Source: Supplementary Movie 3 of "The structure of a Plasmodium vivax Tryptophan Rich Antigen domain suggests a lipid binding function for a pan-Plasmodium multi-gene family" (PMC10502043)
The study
TRAgs are a protein family found in all Plasmodium malaria parasites. The authors study one P. vivax member, PVP01_0000100, and its C-terminal domain (CTD), asking what the domain looks like, what it binds, and whether it has a role in red blood cell invasion.

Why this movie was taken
It is one of three flickering spectroscopy examples: untreated cells, cells with Pfs25 (negative control protein), and, here, cells with purified PVP01_0000100 CTD. Human CD71+ reticulocytes (immature red blood cells) were incubated with 100 µg/ml protein for 45 min at 4 °C, washed, and filmed at 37 °C. Single panel, bright-field with a red filter, 60X oil objective, no fluorescent marker. No parasites are described as added. Recording was at 514 frames per s (0.8 ms exposure) for 20 s; the file has 2000 frames. No clock or scale bar. The supplement mentions contour detection, but no contour overlay is evident in the first and last frames.

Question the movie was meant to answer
How does the reticulocyte outline fluctuate over time in the presence of this protein?

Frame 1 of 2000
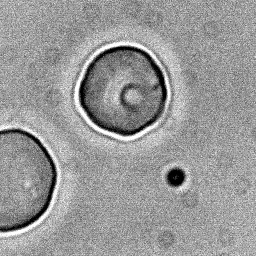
The system is a living reticulocyte, a young red cell that has lost its nucleus but still carries the transferrin receptor CD71. Its envelope is a fluid lipid bilayer tethered through anchoring proteins to an elastic spectrin-actin network. In red cells generally, thermal energy, perhaps with an ATP-dependent contribution that is still debated (PMC3416845), makes this envelope flicker by tens of nanometres or more. Tension and bending stiffness set how far it moves: tension mostly limits the long-wavelength undulations, and bending stiffness the short ones. The experiment asks whether the CTD, incubated with the cells beforehand, alters those mechanics, which matters because an invading merozoite must deform and wrap this membrane. The protein is unlabelled, so its binding cannot be seen here.

At this moment the complete cell is intact and still holds its haemoglobin, judging by its sharp, unbroken rim and darker interior. Its outline is roughly circular but has flattened stretches and a blunt corner, so the membrane is not pulled into a taut sphere. One frame cannot separate a passing undulation from a fixed shape. The ring inside, with a short streak between it and the rim, is probably a membrane dimple or a vacuole left from maturation; with no parasites described, it is weak evidence of infection. The neighbouring cell, only partly in view, also has a corner beside a flat stretch on its free edge, so a faintly angular outline is not peculiar to one cell.

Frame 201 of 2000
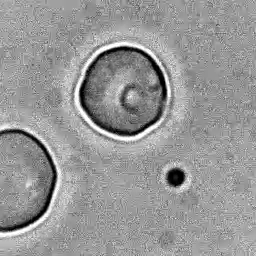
The reticulocyte's envelope is flickering around a steady mean shape: short stretches of membrane move in and out by under one or two per cent of the cell's width, while its size and position hold. The blunt corner softens into a broader curve by the current frame, but it sharpens and rounds in between, so this is reversible undulation, not progressive rounding. The flattened stretch beside it persists throughout and is more often faintly concave than straight, which suggests a fixed feature of the spectrin-supported shape on which the flicker rides. A shallow dent on the opposite side deepens twice and recovers.

Between the streak and the flattened stretch the dark rim is paler than elsewhere, and early in the interval it kinks slightly inward for a few images and smooths again. The membrane there probably tilts out of the focal plane. The ring stays put, so the cell is not tumbling. The neighbour keeps the slight angle at its free edge and moves less. Thermal agitation is probably the main driver. Whether the CTD damps or enhances it cannot be judged without the control cells.

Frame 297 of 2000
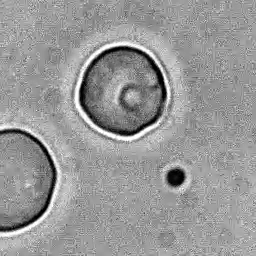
The reticulocyte's envelope keeps flickering about the same mean shape, and its largest bend is now on the side opposite the streak. That shallow dent deepens early, to about one per cent of the cell's width, fluctuates, and has smoothed out by the current frame. The flattened stretch changes much less: it wavers between nearly straight and faintly concave at one fixed place, ending close to its average form, while the corner at its end becomes sharper again. A standing concavity means the cell has membrane area to spare for its volume, so the envelope is not under high tension. Because the bend stays in one place, a pre-curved or locally softer patch of spectrin-supported membrane is likelier than a chance slow undulation.

The dark rim between the streak and this stretch stays pale but shows no lasting kink. The streak remains attached near the rim beside a stationary ring; its fainter inner end varies little more than the surrounding image noise, so its apparent length says little about a fold or a vesicle. Nothing here isolates an effect of the CTD.

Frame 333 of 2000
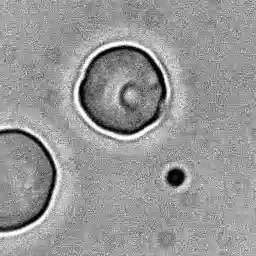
The reticulocyte's envelope buckles: the pale stretch of membrane beside the streak folds into a small, sharp notch, about two per cent of the cell's width deep. The notch appears partway through the interval, eases, then returns more deeply in the current frame. The neighbouring bow-prone stretch keeps its usual faint concavity meanwhile, so the notch does not wait for that bow to relax. The shallow dent on the opposite side deepens again as the notch forms, so the envelope is still fluctuating rather than settling into a new shape.

At the notch the dark rim nearly disappears. This is probably membrane tilting or folding out of the focal plane rather than tearing, because the haemoglobin-filled interior keeps its contrast and the cell its size. So tight a bend is costly in bending energy, so a local fold or weakly supported patch of spectrin skeleton is plausible. The ring holds its place, with its side facing the rim faint, which allows either an open dimple or a vacuole. The neighbour changes little, and a CTD effect remains untested here.

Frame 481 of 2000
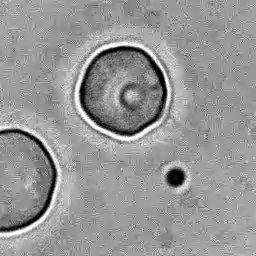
The reticulocyte's envelope releases the sharp notch, folds there once more, and then recovers, so the buckle is elastic and repeatable. The first notch is gone within a few images. The neighbouring bow-prone stretch then dips inward more deeply than before and straightens, and only after that does the notch re-form briefly at its old place. For the rest of the interval the outline there stays smooth, and the dark rim, pale at first, is continuous by the current frame. This fits a stretch of membrane that tilts out of focus and swings back. The unchanged cell size and interior contrast further argue against a tear. The spectrin network probably supplies the restoring force, together with bilayer bending stiffness.

The bow-prone stretch is left shallowly concave beside a sharpened blunt corner, while the dent on the opposite side has flattened out. The outline's faintly polygonal form is the standing shape to which the cell returns, not a new undulation. The ring stays in place, and its rim-facing side is too faint to choose between an open dimple and a vacuole.

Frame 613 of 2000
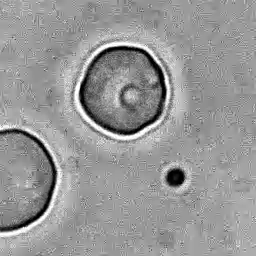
The reticulocyte's envelope goes through another mild, reversible bend. The bow-prone stretch flattens from its shallow concavity, stays nearly straight, then bows inward again toward the current frame. The bend forms at the same place as before while the blunt corner beside it rounds and then partly sharpens. A site that keeps its position while its depth varies fits a pre-curved or compliant patch of the spectrin-supported envelope, gently deepened and flattened by passing undulations.

The dark rim at the former notch pales briefly early on, then darkens, and no sharp fold forms. The opposite side keeps its shallow dent, slightly deeper by the end, and the far shoulder becomes markedly more angular, so several parts of the outline are bent at once. With cell size unchanged, this fits spare membrane being redistributed around a nearly constant volume.

The ring stays in place and the streak stays rooted near the rim. A CTD effect still cannot be inferred from this cell alone.

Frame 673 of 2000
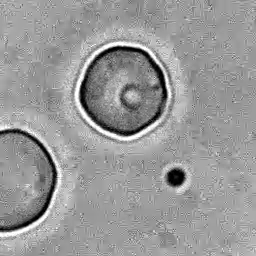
The reticulocyte's envelope flickers through another partial cycle without adopting a new shape. The bow-prone stretch deepens slightly at first, then flattens over the interval and ends straight to faintly convex, with a more pointed blunt corner beside it. The far shoulder stays angular, while the shallow dent on the opposite side weakens midway and is present again by the current frame. Repeated return to the same few bends suggests that the spectrin-supported shape biases where spare membrane flexes, with thermal agitation probably supplying most of the motion.

The rim stays continuous and the sharp notch does not return, although the rim near it kinks slightly in one image, so in this interval only gentle bends are active. The ring holds its position, and the streak changes no more than image noise allows one to trust, so neither helps decide between a vacuole and a dimple.

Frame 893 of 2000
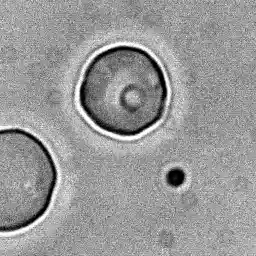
The reticulocyte's envelope keeps flickering about the same mean shape, with no progressive stiffening or rounding. The bow-prone stretch dips inward, recovers, bows again just as deeply and ends almost straight; these two dips in quick succession are among its largest so far. The blunt corner sharpens during both and rounds again as the stretch straightens. The shallow dent on the opposite side is deepest around the first dip and then weakens without disappearing, while the far shoulder keeps its flattened flank for longer before rounding by the current frame. The bends therefore overlap without keeping step, as expected if several thermally driven modes share the same spare membrane; these few moments cannot exclude an active, ATP-dependent contribution.

The rim stays continuous and the sharp notch remains absent. The ring barely moves, and the streak stays rooted near the rim, becoming fainter late on, when a change in focus could be enough to explain it. The neighbour keeps its slight angle; as it is in the same treated sample, it is no untreated control for the CTD.

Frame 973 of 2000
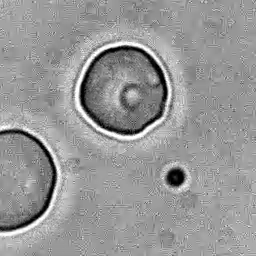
The reticulocyte's envelope draws its bow-prone stretch inward again, mostly late in the interval. The stretch stays nearly straight or faintly concave at first, then ends in a short, distinct dip beside a rounded shoulder. Unlike the earlier notch, the dark rim stays continuous through this dip, so the membrane is probably bending largely within the focal plane. A short bend like this depends more on bending stiffness and spectrin elasticity than the broad undulations do, and its return at this site again fits a compliant or pre-curved patch.

The opposite side dents and then smooths as the dip becomes deepest, while the far shoulder becomes more angular and then flattens again. These parts are still not moving in a fixed relation. The streak is faint near the rim through most of the interval, then shows as a short hook, which a small change in focus could produce as easily as a moving fold. The neighbour holds its slight angle, moving much less than this cell; a CTD effect is still unresolved.

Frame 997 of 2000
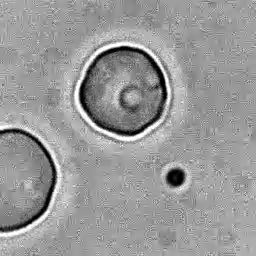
The reticulocyte's envelope releases the short dip almost at once: it is largely gone by the next distinct image, leaving a nearly straight stretch that becomes only faintly concave afterwards. In membranes generally, short bends relax faster than broad ones because bending stiffness and spectrin elasticity restore them strongly and little fluid has to move. This contrast fits that behaviour, though the uncertain time base prevents a rate being given. The quick recovery also argues against a lasting crease, while still allowing a compliant patch.

The blunt corner sharpens as the flanks on both sides straighten, and the shallow dent on the opposite side returns by the current frame, so spare membrane keeps being redistributed. The ring and the streak stay where they were, with changes small enough for focus to explain. The neighbour's outline does not visibly change. None of this isolates a CTD effect.

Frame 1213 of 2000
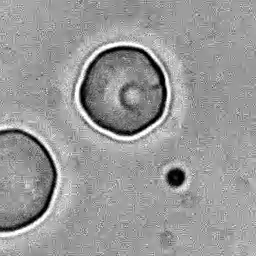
The reticulocyte's envelope now puts much of its visible bending into the flank beyond the streak. That flank curves gently partway through the interval, then straightens and ends in a distinct corner, which is still there in the current frame. Meanwhile the bow-prone stretch dips inward several times, most clearly just before the end, and each time recovers to nearly straight. The dent on the opposite side also deepens more than once, strongly late in the interval, and settles back to its usual shallow form. With cell size steady, this fits a few broad modes sharing the same spare membrane on top of a faintly polygonal resting shape. The straight flank could be a slow undulation or a shape favoured by the spectrin skeleton.

The former notch site has become smoother: its rim darkens through the second half of the interval and is now continuous and dark, so the membrane there probably stands upright in the focal plane. The neighbour keeps its angular free edge. Neither cell shows progressive stiffening, and a CTD effect remains untested here.

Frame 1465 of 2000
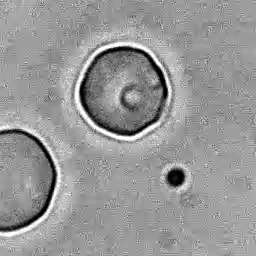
The reticulocyte's envelope gradually tilts or folds again at the site of the earlier notch. Between the streak and the bow-prone stretch the rim starts dark and continuous, pales in steps through the interval, and by the current frame is faint, straightened and drawn slightly inward, with a small kink at its end but no full notch. The neighbouring cell's rim keeps its contrast throughout, so a focus shift of the whole field is unlikely; a local tilt of this membrane, or a slight tilt of this cell, fits better. Tearing is unlikely, since the cell keeps its size and interior contrast. The return to the same place strengthens the case for a locally compliant or pre-curved patch of spectrin-supported membrane, perhaps a weakly anchored one.

The bow-prone stretch dips inward unusually deeply just before the current frame and has partly relaxed by it. The flank beyond the streak rounds and straightens to a sharp corner repeatedly and ends nearly straight, so its earlier straightness was a passing bend. The ring stays stationary. Whether the CTD promotes such folds cannot be told from this cell.

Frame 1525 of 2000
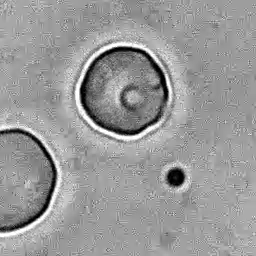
The reticulocyte's envelope stays easily bent at the site beside the streak and kinks there repeatedly. The rim remains pale and slightly drawn in as the interval begins, then the membrane folds into short, shallow notches in the second half, each largely gone by the next image or two, and is kinked inward again in the current frame. Such quick, repeated recovery shows that the fold is elastic and the site compliant rather than damaged, with bilayer bending stiffness and the spectrin skeleton probably restoring it each time.

The bow-prone stretch fluctuates between almost straight and concave and is distinctly inward in the current frame, at the same moment as the kink, so the two neighbouring patches can bend together. The flank beyond the streak becomes slightly rounder, and the usual dent on the opposite side is all but gone. Spare membrane is probably being shifted around the outline at constant cell volume. The ring holds its place, the neighbour keeps its slight angle, and a CTD effect remains unresolved.

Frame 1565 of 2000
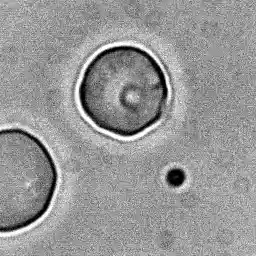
The reticulocyte's envelope relaxes its bow-prone stretch while the site beside the streak buckles twice more. The inward dip of the bow-prone stretch eases over a few images. The rim at the buckle site stays pale and kinks sharply inward, recovers by the next image to nearly smooth, and by the current frame is faint and offset inward again. This fold can therefore recur in quick succession, which supports a locally compliant patch of spectrin-supported membrane. The bow-prone stretch is nearly straight in the current buckle, yet both sites were bent together when the interval began. A simple handing of spare membrane from one to the other is therefore unlikely.

The blunt corner becomes more pointed as the flank on its other side flattens. The streak shows no change that can be tied to the buckles, so a mechanical link is not supported. Cell size and interior contrast hold, arguing against rupture; a CTD effect remains untested.

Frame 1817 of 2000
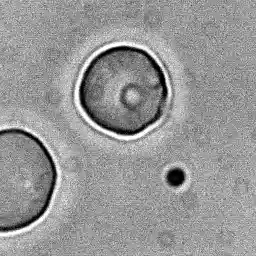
The reticulocyte's envelope buckles again and again at the site beside the streak, some folds as deep as any before. The current fold deepens at once, with the rim and its halo almost lost, then eases. Further notches form and release during the first half of the interval, the deepest, about two to three per cent of the cell's width, near its middle. The site is then calmer until the current frame, where the rim is faint and notched once more. Each fold recovers within a few images, so the patch remains elastic, but its rim stays paler than it was for most of the recording, as if this stretch now rests tilted out of focus.

The bow-prone stretch dips inward in the first half. Soon after the deepest notch it swells outward for a few images, erasing its usual concavity, so even that standing shape is flexible. Dips and notches sometimes coincide and sometimes do not, which fits overlapping undulations. The ring stays put and the neighbour keeps its angle. With cell size and interior contrast steady, nothing suggests rupture or progressive stiffening, and a CTD effect remains untested.

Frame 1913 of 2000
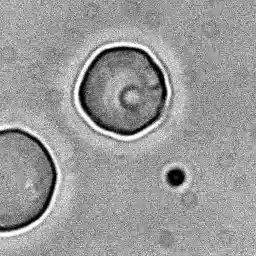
The reticulocyte's envelope mostly quietens at the buckle site, and its bending ends up spread around the outline. The rim beside the streak stays pale throughout. The notch eases by the next image, shallower kinks form twice in the first half and release quickly, and after that the membrane there is smooth although still thinly outlined. The bow-prone stretch dips inward mildly several times, not in step with the kinks, which supports two compliant patches bent by overlapping undulations rather than one trading membrane with the other.

The flank beyond the streak rounds early, then flattens by the current frame, leaving a distinct corner on the far shoulder, while the dent on the opposite side is nearly absent. The cell ends faintly hexagonal at unchanged size, an accentuated version of its resting polygon, as expected if several broad modes share spare membrane at constant volume.

The ring and the neighbour's angular edge do not visibly change. Flexibility persists late in the recording, but a CTD effect on it remains untested.

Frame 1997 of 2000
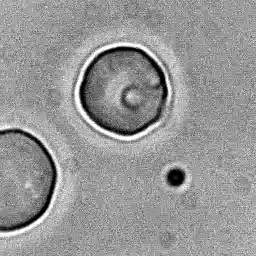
The reticulocyte's envelope ends the recording still flickering about the same mean shape, with its two compliant patches active again. The site beside the streak notches sharply early on, smooths while its rim fades to one of its palest moments midway, then buckles repeatedly in the last part of the interval, to about two per cent of the cell's width, and is still kinked in the current frame. The bow-prone stretch is straight or only shallowly concave until the last two images, when it dips distinctly. The two bends overlap with no fixed order, which again fits superimposed undulations. Meanwhile the flank beyond the streak flattens further and then rounds, so the hexagonal outline was transient.

The ring stays stationary with the streak still rooted near the rim; dimple and vacuole both remain possible.

Across the movie this cell shows no rupture or progressive stiffening, and its overall flicker is steady, although the buckle site is paler and folds more often late in the recording. That does not mean the CTD has no effect: the protein was added before filming, so any change could already be present, and only comparison with many control cells could reveal it.

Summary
A reticulocyte's envelope is a fluid bilayer anchored to an elastic spectrin-actin network. Thermal agitation, perhaps with a debated ATP-dependent contribution (PMC3416845), probably drives its flicker, while tension and bending stiffness limit it. This cell fluctuated around one faintly polygonal mean shape from frame 1 to frame 1997. It kept its size (area steady to about 0.4%), position and interior contrast. Times are frame numbers because the real time base is uncertain.

Two neighbouring stretches of membrane bent most conspicuously. One is slightly concave in the cell's resting shape and deepened briefly (around frames 361, 761, 801, 973, 1461, 1525 and 1681); the dip at 973 was gone by the next distinct image. Near 1729 it swelled outward. The other, nearer the internal streak, has a persistently pale rim and buckled around 57, 321-341 and 377. It formed no deep notch until about 1500, then buckled repeatedly (for example 1537, 1573, 1705, 1817, 1921 and 1981). Its rim was darkest near 1213 and stayed pale from about 1450, while the neighbouring cell's rim did not change. Bends recovered at least partly, so these were elastic excursions with no sign of rupture. I saw no progressive stiffening or rounding: overall flicker was the same in each quarter of the movie.

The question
With the CTD present, the reticulocyte's outline fluctuates continuously and reversibly around a stable polygon. Shape changes, excluding whole-cell movement, are about 0.4% of the cell's radius, and motion is uneven around the rim. Frames 1213, 973 and 1525 show the bow-prone stretch from nearly straight to distinctly concave; 333, 1573 and 1705 show the buckles.

The paper's two example control movies show less shape change by the same measure, about 0.2% of the radius in both the untreated and the Pfs25 cell. Including whole-cell movement, the values are about 0.7% here, and 0.3% in each control. That is one cell per condition. The neighbour, given the same CTD, moved only about 0.25% on the latter measure, as little as the controls, so differences between cells could explain the contrast. The movie answers the descriptive question but cannot show that the CTD changes flicker: binding is invisible and treatment preceded filming. Tension and bending modulus, which flicker spectroscopy measures cell by cell (PMC9142571), would need a scale, a secure time base and many untreated and Pfs25-treated cells.

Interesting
1. Bending recurs at two adjacent sites, yet their depths are uncorrelated, and the buckle site became more active late. This could mean locally weak spectrin anchorage, pre-curved membrane, an outline pinned elsewhere by contact with the glass, or a slight tilt of this cell. I am confident of the recurrence, not the cause. Local fluctuation maps, spectrin and ankyrin imaging, and filming on non-adhesive surfaces would help.

2. The internal ring moves by no more than about 1% of the cell's width, and the streak stays rooted near the rim. The streak's apparent changes in length barely exceed image noise and do not follow either bend. This could be a surface dimple with a fold, or a maturation vacuole; endocytic and autophagic vacuoles are known in maturing reticulocytes (PMC8953437). Confidence is low. Three-dimensional imaging with a membrane dye and an extracellular tracer would show whether the space opens outward.

3. The partly visible neighbour has its own lasting corner but flickers less. Reticulocyte maturity might set flicker: in cord blood, cells with more CD71 have a higher membrane shear modulus (PMC3793000). Surface-to-volume ratio is another candidate. Either would complicate treatment comparisons. Confidence is low, with one partial cell. Measuring CD71 level, area, volume and flicker in the same cells would test this.

